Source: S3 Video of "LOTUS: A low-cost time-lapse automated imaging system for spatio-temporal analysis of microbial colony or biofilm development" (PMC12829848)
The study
The authors build a low-cost automated imager with switchable LEDs and filters, and test it on E. coli MG1655-derived biofilms on agar, including strains carrying fluorescent reporters.

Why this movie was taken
It is part of a phototoxicity test. Twelve biofilms are shown: columns are illumination schemes (No LED; White; White and Blue; White, Blue and Green) and rows are replicates n1 to n3. The No LED control was imaged only at 24-h intervals. Each box has up to four views: White light1 (top left) and White light2 (bottom right), probably transillumination (biomass) and epi-illumination (surface) respectively; Blue light (top right), for green GFPmut2 fluorescence; Green light (bottom left), the red-fluorescence mode. Black quadrants are modes not used. The exact strain is not given in the main text. Biofilms are normally spotted on salt-free LB agar at 28°C. The printed clock runs from 0 to 5 days 36 min; no scale bar.

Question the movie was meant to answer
Does repeated LED exposure during imaging affect biofilm growth or fluorescence, and does this depend on which LEDs are used?

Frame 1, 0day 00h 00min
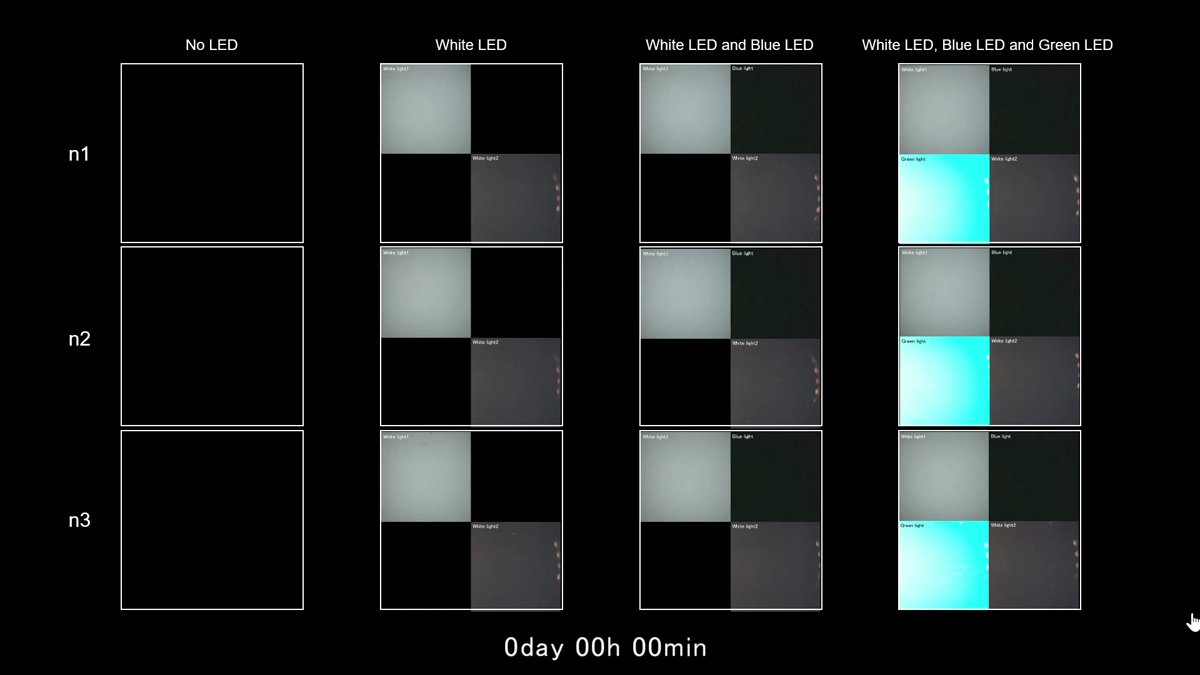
The system is twelve *E. coli* biofilms, each about to grow from a drop of cells on agar. Cells at the air-agar surface divide on nutrients diffusing from below, and the colony spreads mainly from its edge, where food is least depleted. As inner cells starve, K-12 strains grown without salt below 30°C typically switch on the stress sigma factor RpoS and the regulator CsgD, and make curli amyloid fibres. Strains able to make cellulose add it, and the stiffened sheet can then wrinkle; the strain here is not specified, so matrix and wrinkling remain open.

The experiment asks whether the imaging light disturbs this growth. Blue light is the likeliest hazard, because flavins and porphyrins absorb it and generate reactive oxygen; it could also bleach GFPmut2. Green light is usually less harmful.

At time zero the populations are too sparse to see. The transmitted-light views of all nine LED-exposed samples show no distinct colony, and the blue-light views are dark, so there is no detectable GFPmut2 signal. The bright green-light field precedes any visible biomass, so it is background light rather than red fluorescence. The unlit controls show no image yet, so treatments cannot be compared.

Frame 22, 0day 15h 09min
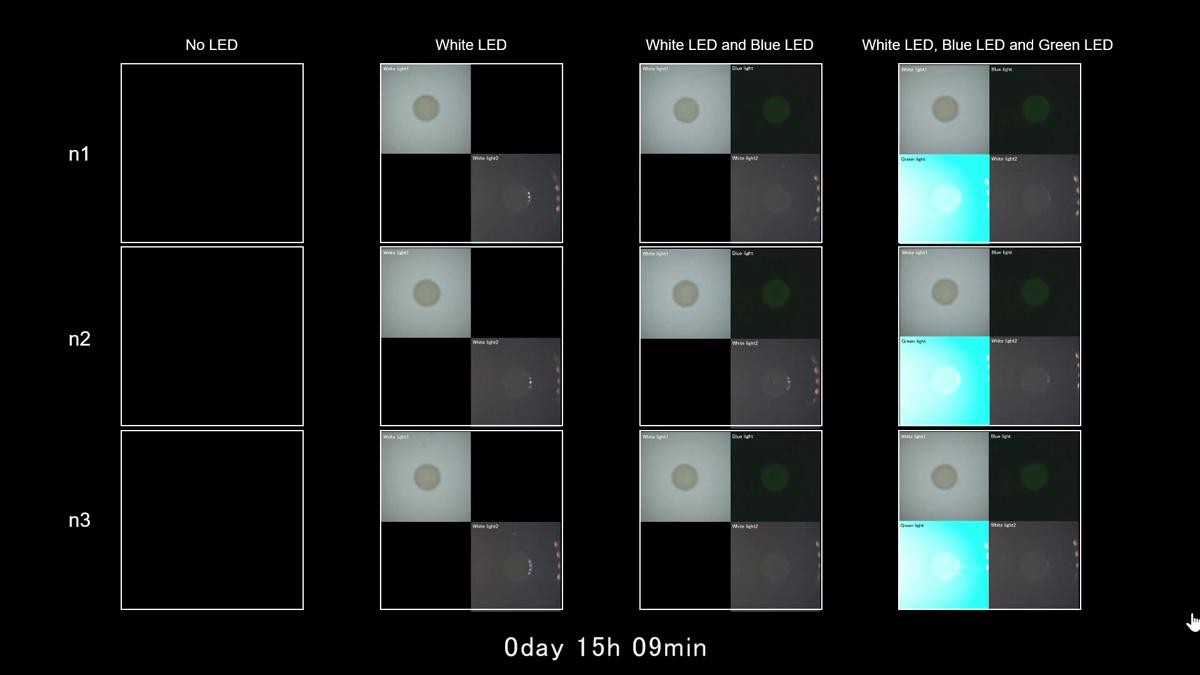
The spotted cells have multiplied into dense, smooth colonies. Nothing distinct is seen in transmitted light for about 5 h, probably because lag and exponential growth stay below detection. Near 7 h a faint outline appears first, likely because drying carried cells to the drop's rim and edge cells share nutrients with fewer neighbours. The interior fills in by 10 h and keeps darkening to 15 h, while the diameter barely changes and the rim stays slightly denser than the middle. Growth so far is therefore mainly filling in and thickening within the drop's footprint.

Green fluorescence rises above background at about 7-8 h, together with the first visible biomass, is plain by 10 h and then strengthens in step with density. More GFPmut2-bearing cells could explain it without promoter induction; autofluorescence may contribute. The disc in the green-light view could be scattered background, so it does not establish red fluorescence.

No wrinkles are visible. The three lit groups reach similar size, density and, where blue light is used, fluorescence, so added blue or green light has no obvious early cost; without control images, harm common to all lit groups remains possible.

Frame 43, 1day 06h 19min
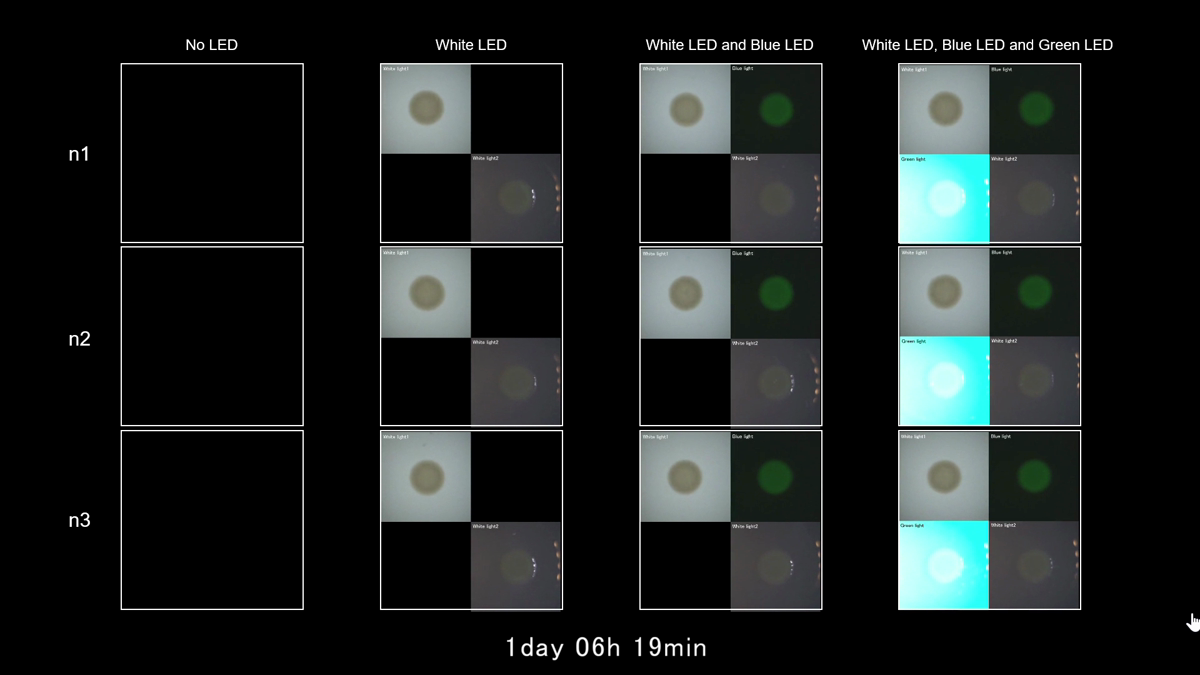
The biofilms have shifted from filling the drop's footprint to spreading beyond it. All nine lit colonies begin to widen at about 15 h and then advance steadily, gaining a quarter to a third in diameter while staying round. Edge cells probably drive this because they push onto free agar with unused nutrients, while the crowded interior depletes its own supply. The interior is still thickening as well, since its optical density nearly doubles.

In transmitted light a slightly darker ring surrounds a paler centre. It lies just inside the original drop's edge, where the first outline appeared, and not at the new margin, so it is probably extra biomass inherited from the cells that dried at the rim. GFPmut2 fluorescence is also a few per cent brighter there, which fits a locally thicker layer better than light scattered by a sloping edge.

Fluorescence per area roughly doubles across the colony, in line with the thickening; stable GFP building up in slowly dividing cells could add to it. Any bleaching by blue light is therefore outpaced by production.

The surfaces remain without visible wrinkles. Size is similar among lit groups, and fluorescence is similar with or without green light. The unlit controls still show no image, so a shared light effect remains untested.

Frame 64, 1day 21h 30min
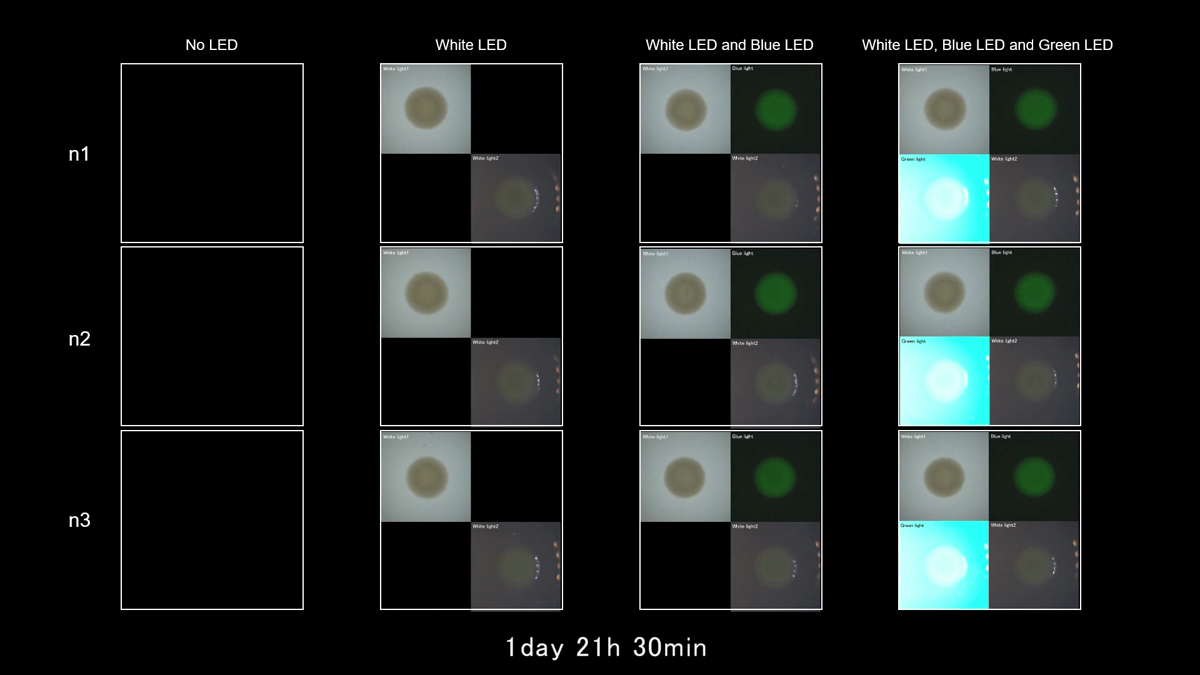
The biofilms keep expanding from their edges, and all nine lit colonies stay round while widening by roughly another fifth. The advance is close to that of the previous interval, or slightly less. A nearly steady advance is what a growing rim of fixed width would give, whereas exponential growth of the whole colony would have widened it faster and faster. What fixes the rim's width is not visible here. Cells behind it may run short of food and oxygen, but work on non-matrix-forming E. coli colonies attributes it mainly to mechanics, because crowded cells tilt upright and stop pushing outward [PMC12106844].

The interior continues to thicken, and its GFPmut2 fluorescence brightens by about a third as the signal also spreads with the new margin. Newly added cells therefore carry the reporter. Thickening explains much of the inner rise, and stable GFP retained by slowly dividing cells could explain the rest.

Transmitted light still shows the slightly darker ring at the old drop rim, but no wrinkles are resolved. Curli may be accumulating in starved layers, but nothing here reports it. Expansion remains similar across the lit groups, so added blue or green light has no clear cost; the empty control panels still leave white light's own effect untested.

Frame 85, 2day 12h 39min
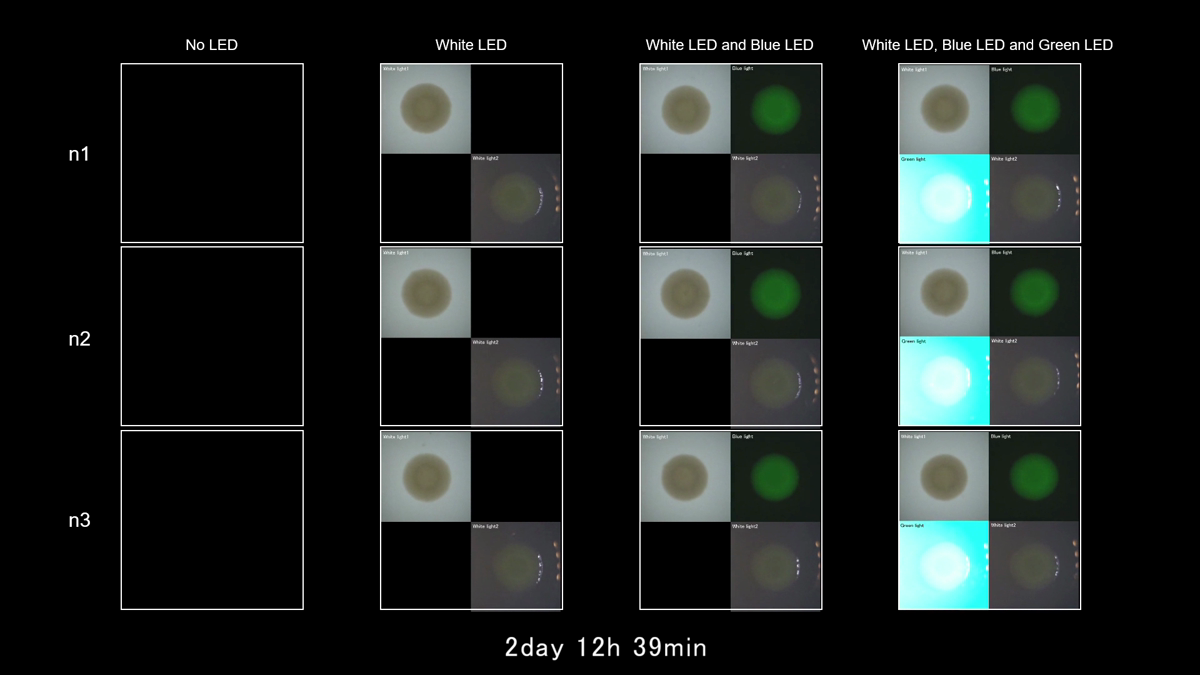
The biofilms are still growing outward at their margins, but most have begun to slow. All nine lit colonies stay nearly circular and gain roughly a seventh to a sixth in diameter, without a burst or stall. Three of them, the first white-only and the first two white-and-blue replicates, hold almost the same pace as before, whereas the other six advance about 10-20% more slowly. The slower six include members of every lighting scheme, so the split does not follow the LEDs. Food or water may be falling at their edges, or local agar conditions may differ; the movie cannot tell which.

The interior keeps thickening, though less quickly than before, and its GFPmut2 fluorescence rises by another fifth. Blue exposure has thus caused no visible net bleaching, and stable GFP held in slow-growing cells could contribute. The faint ring at the original footprint stays in place while newer growth surrounds it, and no wrinkles are resolved.

White-only colonies average slightly wider than those under all three lights, but the replicates spread nearly as much, so this cannot be read as blue-light harm. The unlit panels remain empty.

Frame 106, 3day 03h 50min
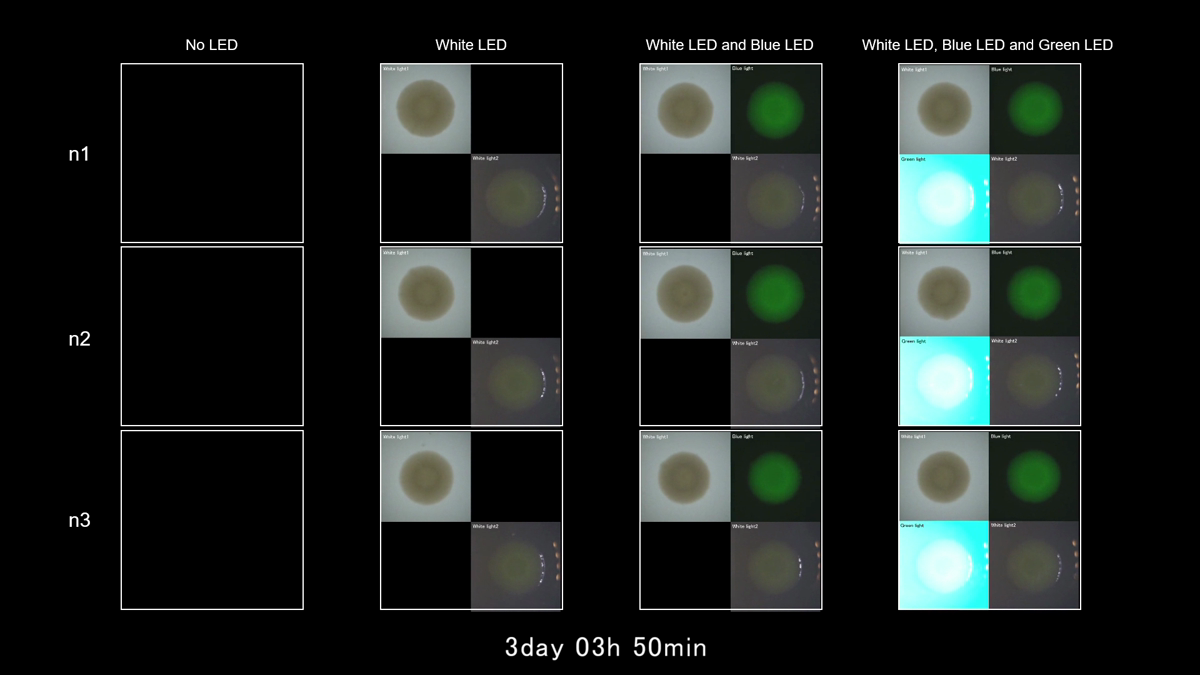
The biofilms are still advancing at their margins, adding roughly 10-15% to their diameter without a pause, but the front is slowing. Six of the nine lit colonies now advance about a quarter more slowly than they did before two days. The same three leaders, the first white-only and the first two white-and-blue replicates, have lost only a little pace. Depletion or drying at the edge would give this gradual decline, and the leaders may simply sit on wetter or richer agar.

The outlines remain round overall, but some margins are slightly uneven, for example on the second white-only and third white-and-blue replicates. Small local differences in growth, nutrients or surface wetness probably let some edge sectors move ahead.

The newest rim carries GFPmut2 but is dimmer than the interior, consistent with its thinner cell layer or with less time for stable GFP to accumulate. The interior still thickens and its fluorescence gains a little over a tenth, so blue exposure still causes no net bleaching. The ring at the old drop rim persists without resolved wrinkles, and matrix production remains unreported.

White-only colonies are still slightly wider on average than those under all three lights, but replicates vary by a similar amount and the third white-and-blue colony is now the smallest. A modest light cost therefore cannot be established, and the unlit panels remain empty.

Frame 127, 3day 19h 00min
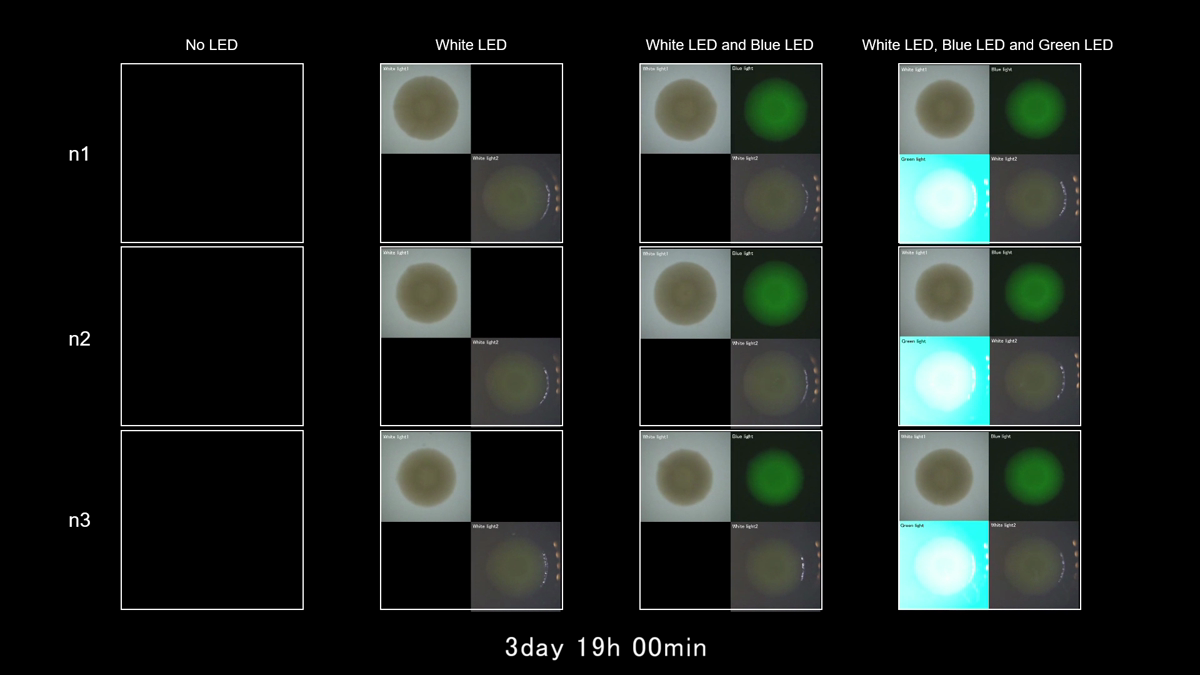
The biofilms are still being extended by growth at their margins, but the front has clearly slowed in most of them. Diameters rise by roughly another tenth, and six of the nine lit colonies now advance at about 70% of their pace before two days. The three leaders have also lost a little speed. Nutrients falling in the surrounding agar, drying or waste could each cause this, and the slowdown appears under every lighting scheme.

Several margins are slightly scalloped, including those of the third white-and-blue replicate, and most shallow bulges keep the same position as the front moves outward. The third white-only replicate has newly begun to push out a bulge. These leads reflect real local differences in edge growth; inherited differences between sectors or uneven agar wetness could cause them.

GFPmut2 signal follows the front and stays dimmer at the rim. The interior brightens by less than a tenth while its optical density rises by a similar fraction, so inner thickening is nearing a plateau and production still exceeds any bleaching. No wrinkles are resolved.

Colonies under all three lights average smaller than white-only ones, yet nearly match the smallest white-only replicate. The smallest of all is the third white-and-blue colony, while its two sisters exceed two of the white-only ones. Size therefore does not track blue exposure consistently, and the empty unlit panels still leave a shared light effect untested.

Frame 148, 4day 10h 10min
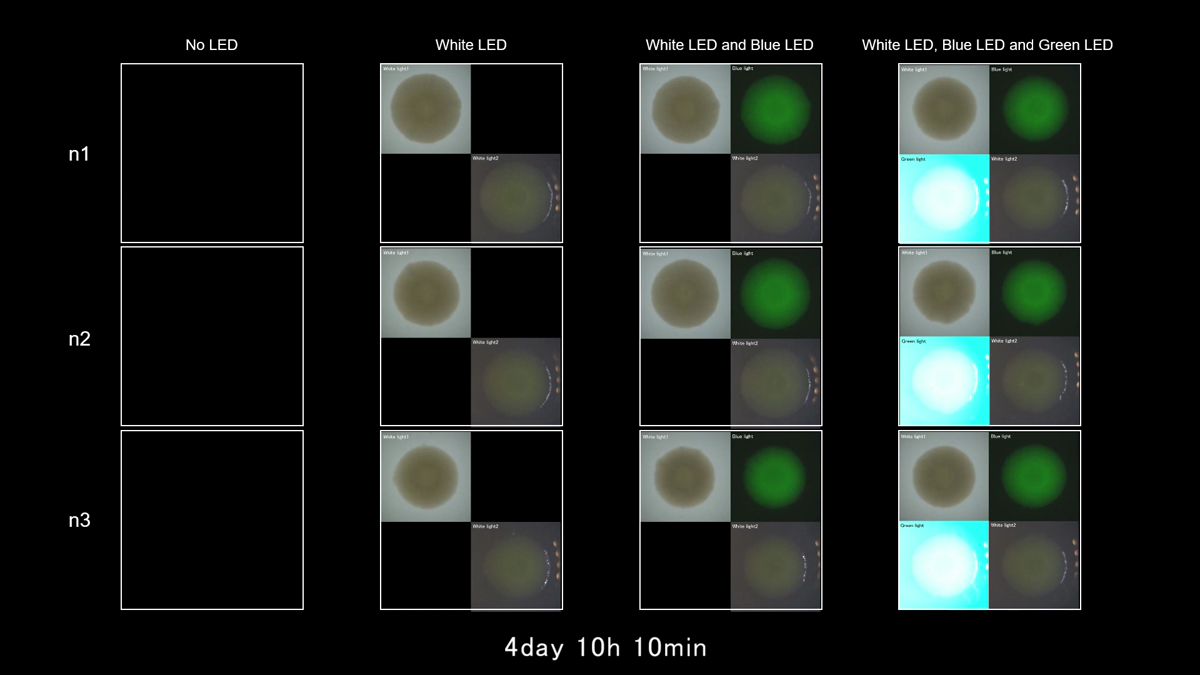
The biofilms are still gaining area at their margins, and now even the fastest ones are slowing. All nine lit colonies add about 7-9% to their diameter, gradually and without a step. The three leaders lose the most pace, about a tenth to a quarter within this one interval, which narrows the gap to the other six. A finite agar supply would do this, because larger colonies draw on more of it, although drying or accumulated waste could act the same way. In other E. coli colonies on agar, radial expansion is reported to stay constant for several days until nutrient is exhausted [PMC12106844].

The shallow bulges persist, for example along the lower edge of the second three-light replicate, and the newer bulge on the third white-only replicate grows more prominent. Local leads at the front are therefore carried outward. The faint ring stays at the original drop rim as the margin moves away, so older regions no longer spread sideways.

Interior GFPmut2 still rises slightly, by about 7%, as the inner layer thickens only a little, so blue exposure causes no net loss. No wrinkles are resolved.

The third white-and-blue colony remains the smallest, while its sister replicates rival the white-only ones. Replicate variation still obscures any light cost, and the unlit panels remain empty.

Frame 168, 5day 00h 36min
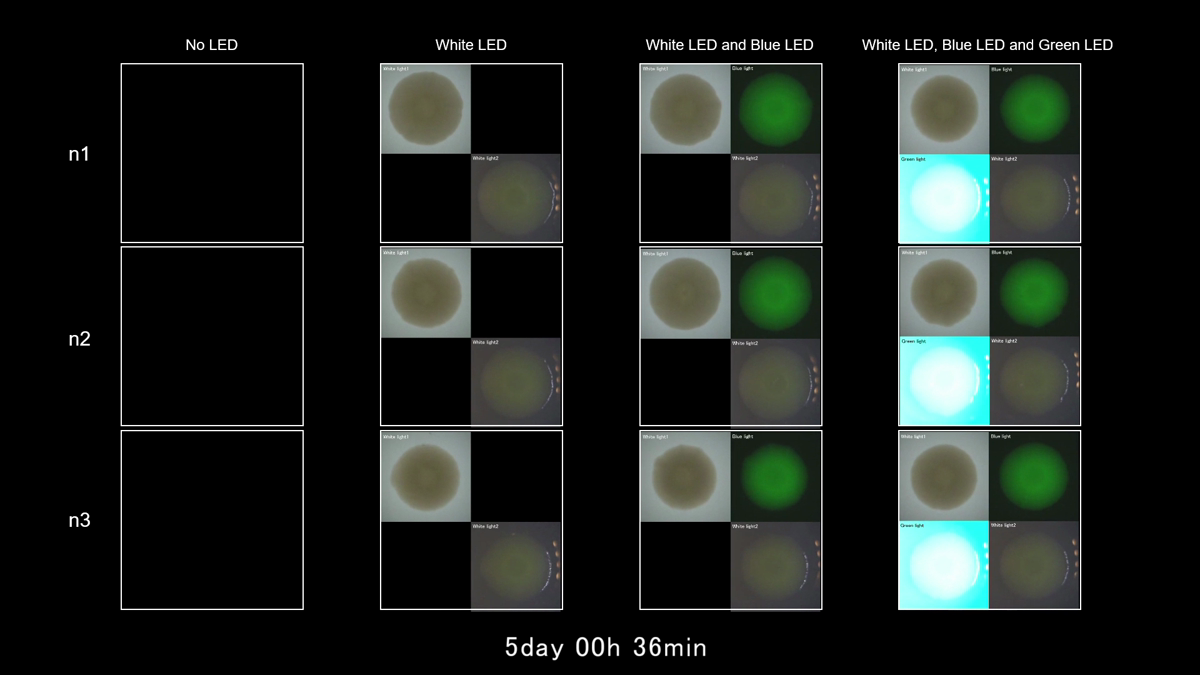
The biofilms are still spreading from their edges, but the front has slowed to about half its pace before two days. All nine lit colonies gain only about 5-6% in diameter, and the former leaders now advance no faster than the rest. This convergence under every lighting scheme suggests a shared limit, such as nutrients depleted in a finite volume of agar, drying or accumulated waste; the movie cannot separate these.

Shallow bulges persist, including on the lower margin of the second three-light replicate, and the one on the third white-only replicate keeps growing, so leading sectors keep their local advantage. GFPmut2 extends with the rim and rises only a few per cent inside, where thickening has almost stopped. Five days of blue exposure has therefore caused no visible net loss of signal, which ends equally bright with or without green light, and no wrinkles have been resolved.

Three-light colonies end close to the smallest white-only replicate and average about 5% narrower than the white-only group, but the smallest colony of all received white and blue only while its sisters rival white-only. The third replicate is also the smallest within each lighting scheme, which hints at a plate or position effect. A small light cost remains possible. With the unlit panels still empty, the movie cannot test white light's own effect.

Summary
Each biofilm is a crowded bacterial population fed by nutrients diffusing through agar. The cells first multiplied within the drop's footprint: outlines appeared near 7 h, the interior filled by 10 h, and density rose with little widening until about 15 h. Growth then shifted to the margin while the interior went on thickening at a falling rate. From 1 day 6 h to 5 days the lit colonies roughly doubled in diameter. The front was nearly steady until about two days, slowed from then on in six colonies, and slowed later in the three fastest; by the end all nine advanced at about half their earlier pace. A growing rim of roughly fixed width fits the early phase, whether set by nutrient shortage behind it or by crowded cells tilting upright, as reported for other E. coli colonies [PMC12106844]. Depleted nutrients, drying or waste could explain the later slowing. Cell division was not measured directly.

Green fluorescence rose with the first visible biomass at 7-8 h and kept rising inside, ever more slowly, to day 5. Its dimmer rim fits thinner or younger growth. Thickening and retention of stable GFPmut2 could explain the pattern without promoter regulation. No wrinkles were resolved, and nothing reported curli or cellulose.

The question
Partly. Repeated exposure did not stop growth or reduce fluorescence under any lighting scheme. At 1 day 6 h all nine lit colonies are within a few per cent in size. By 5 days three-light colonies average about 5% narrower than white-only ones, but two white-and-blue replicates rival white-only and the third is the smallest of all, and the third replicate is smallest in every scheme. With three replicates, a small light cost cannot be separated from chance, plate or position effects. Slowing occurs in every group, so it is not specific to blue or green light. Added green light causes no loss of GFPmut2 signal. The No LED panels are empty throughout the movie, so harm shared by all lit groups, and fluorescence without blue exposure, remain untested.

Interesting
1. The front slows from about two days in most colonies, but only after three to four days in the three fastest, and the speeds then converge. I am confident of the slowing, but not of its cause: nutrient depletion, drying and waste remain open. Measuring radius against time on thicker, richer or humidified agar would separate them.

2. Shallow bulges at the margin persist and are carried outward, as in the second three-light replicate, and one on the third white-only replicate arises only after about 3 days 10 h. Faster-growing lineages or local agar wetness could produce them. I am confident they persist, but unsure why. Cells from bulges and neighbouring margins could be respotted and sequenced; inherited advantage should reappear on fresh agar. Mixing two neutral fluorescent strains would show whether bulges match lineages.

3. A faint ring of denser, slightly brighter biofilm stays at the original drop rim for five days, long after the margin has moved away. It probably preserves the uneven deposit of the drying drop. Curli can also give K-12 colonies concentric rings [PMC10587114], so matrix could contribute. Confocal sections, a curli (csgB) reporter and an amyloid dye would tell whether the ring differs in height or matrix, and a constitutive second reporter would correct GFPmut2 for biomass.

